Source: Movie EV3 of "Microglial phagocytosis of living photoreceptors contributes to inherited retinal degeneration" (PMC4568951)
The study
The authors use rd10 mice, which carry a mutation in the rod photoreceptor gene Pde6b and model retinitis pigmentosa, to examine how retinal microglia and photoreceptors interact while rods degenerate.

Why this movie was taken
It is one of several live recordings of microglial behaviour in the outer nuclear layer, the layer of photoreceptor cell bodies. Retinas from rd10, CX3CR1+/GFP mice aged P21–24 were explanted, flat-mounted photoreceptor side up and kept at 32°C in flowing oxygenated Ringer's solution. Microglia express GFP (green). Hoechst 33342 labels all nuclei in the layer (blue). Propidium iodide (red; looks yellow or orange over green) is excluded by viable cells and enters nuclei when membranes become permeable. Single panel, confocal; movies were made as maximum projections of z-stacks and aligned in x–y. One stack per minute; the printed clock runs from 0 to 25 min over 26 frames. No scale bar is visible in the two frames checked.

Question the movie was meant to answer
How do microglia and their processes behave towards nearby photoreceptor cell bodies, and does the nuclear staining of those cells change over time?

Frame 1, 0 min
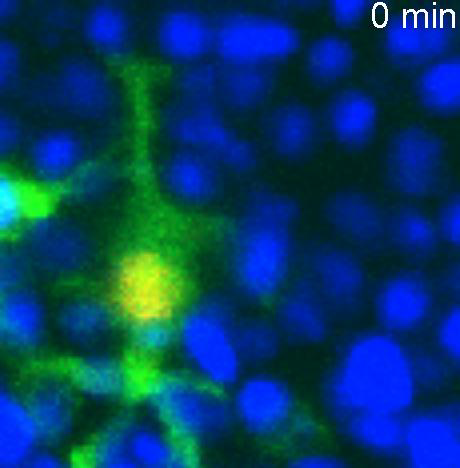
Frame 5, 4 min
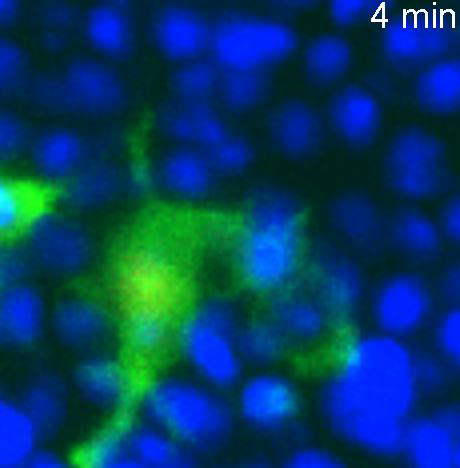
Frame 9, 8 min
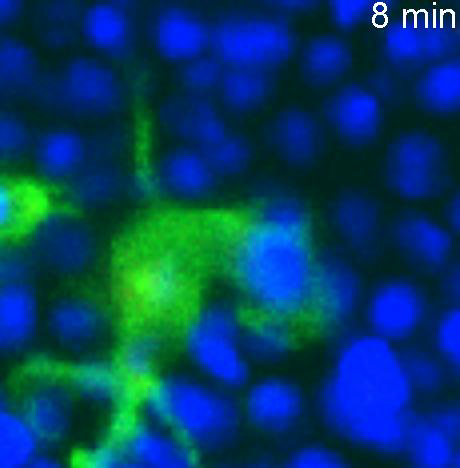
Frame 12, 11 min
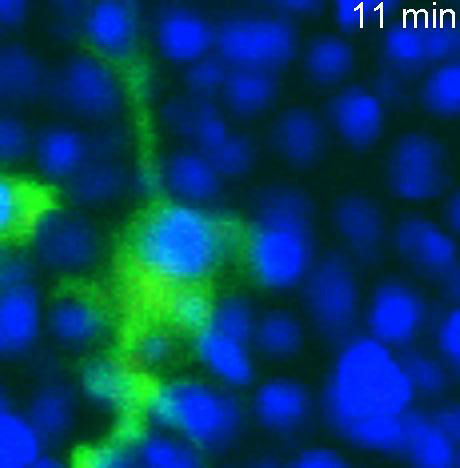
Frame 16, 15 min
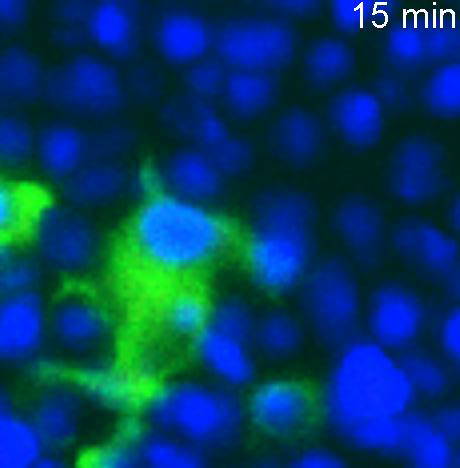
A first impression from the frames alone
A wrapped, propidium-negative nucleus is carried into the soma in about three minutes while its touching neighbour is left behind. Seen: from 1 min GFP outlines a dim, GFP-poor nucleus beyond the arm. The outline closes into a cup by 6-7 min and the dim nucleus overlaps a brighter neighbour by 8 min. By 10 min one nucleus is moving into the soma, while another remains close to where the brighter neighbour began. No clear propidium appears in either. Inference: the cup selected the dim cell and drew it in before detectable membrane failure. The GFP-outlined, GFP-poor start argues against this being the microglia's own nucleus, but the two nuclei cannot be told apart at 8-9 min, so their identities could be swapped. Engulfment of living rods in rd10 is already reported by this study (PMC4958518); the selectivity between touching cells is the less explained part.

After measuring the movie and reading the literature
Microglia swallows one retinal cell, spares its neighbour
In a degenerating mouse retina one immune cell wraps one cell that shows no sign of membrane damage and pulls it into its body, after also touching but not taking the cell beside it; the source paper already describes this behaviour and illustrates it with this same recording.

What could not be tested comes first: with only a projection there is no z-tracking, no marker of cell type and no phosphatidylserine signal, so enclosure in depth, identity and the reason for the choice stay open. The count is one capture and one touching neighbour left, in one movie.

What is seen: a microglial arm spreads over a photoreceptor-layer cell, closes around it and carries it into the microglial body, while the cell touching it stays behind. GFP outlines a GFP-poor space from the second frame, with a clear rim by frames 7-8. The Hoechst inside climbs from 104-155 to saturation by 8-9 min. An unguided search recovers the path from 2 to 10 min, but also a false void, the empty gap under the arm, often with a higher score. The two nuclei merge in projection at 8-9 min and are apart by 11 min, one in the soma, the other about 20 px from where the neighbour began. A swap is unlikely, not excluded.

The interpretation is only partly supported. The taken cell was probably dim because it lay at the edge of the imaged depth; this is inference. The neighbour was not ignored: GFP over it rose from 50 to 114 by 5 min and to 67-78 again at 14-20 min. Contact without uptake is seen; selection by a property of the cell is untested.

Propidium is absent from the taken nucleus at capture. A weak red signal, corrected for GFP, exceeds every control patch only at 23-25 min; up to 21 min it is within their range. This fits membrane failure after engulfment. It does not prove prey, since a soma nucleus in EV2 also reddens.

Timing is uncertain: Figure 5C prints 6, 12 and 50 min on images that match movie clock 3, 6 and 25 min.

The source paper already reports the event. Figure 5C marks the same cell and the EV3 legend describes its engulfment, translocation and retention. The text says most probing ends in release and that 36 of 37 engulfed cells were propidium-negative. EV2 shows capture while other somata are only probed. PMC4958518, opened, describes the same sequence in two CX3CR1 genotypes.

What is left is one pair in which a touching neighbour was handled and released, an instance of known probe-and-release. Deciding whether it is selective needs z-stacks, reporters and many touching pairs.

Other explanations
These are not added to the 80% exactly; shares are rough.
Identity swap (the bright neighbour was taken, the dim cell left): about 10%. For: overlap at 8-9 min in a projection; outline 31 x 51 before and 41 x 48 after at threshold 200. Against: continuous void path; the remaining nucleus stays within about 20 px and keeps its dim upper part.
The microglia's own nucleus moving in from another plane: about 6%. For: large, bright, and no clear own Hoechst nucleus seen earlier. Against: it arrives along the arm inside a void; GFP over it is about 130 against about 225 in the soma, while the left microglia's nucleus has GFP 232-255 with Hoechst 250-253. Not decisive: a soma nucleus in EV2 also looks GFP-poor and turns pink with time, so neither low GFP nor late red proves prey.
Passage above or below without enclosure: about 4%. Against: rim, co-transport, and retention to the last frame. Needs z-planes.
Late red is bleed-through or noise (sub-claim): about 20%. Against: above 59-65 of 59-65 control patches at 23-25 min. For: small signal, and inside the control range to 21 min.

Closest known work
Nearest: PMC4568951 (source, opened, passages and figures): same event, same recording, and the probing-versus-engulfment distinction. Left as new: only that this one touching neighbour was handled twice and left, plus a late propidium rise in this nucleus, of a kind the paper describes.
PMC4958518 (opened, passages; a different 2016 Glia paper, not the source study as the first reader wrote): same preparation, probing, engulfment, later propidium labelling and translocation; it compares CX3CR1 genotypes.
PMC6161320 (abstract only): living tau-bearing neurons expose phosphatidylserine and are phagocytosed; culture.
PMC3481398, PMC4336556 (abstracts only): microglial phagocytosis of viable neurons, no retina.
PMC9674339 (abstract only): zebrafish microglia engulf one apoptotic neuron at a time; apoptotic targets.

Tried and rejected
Duplicate frames, drift and red saturation as the cause: rejected. Dim Hoechst as a mark of the chosen cell: not supported. Thresholding the two nuclei at 8-10 min: they merge, so the GFP void was followed. Hand-started void search: slipped off the nucleus at 11 min, so it was repeated unguided; that also finds the empty gap under the arm. An onset of propidium before 22 min: dropped, as control patches reach the same level.

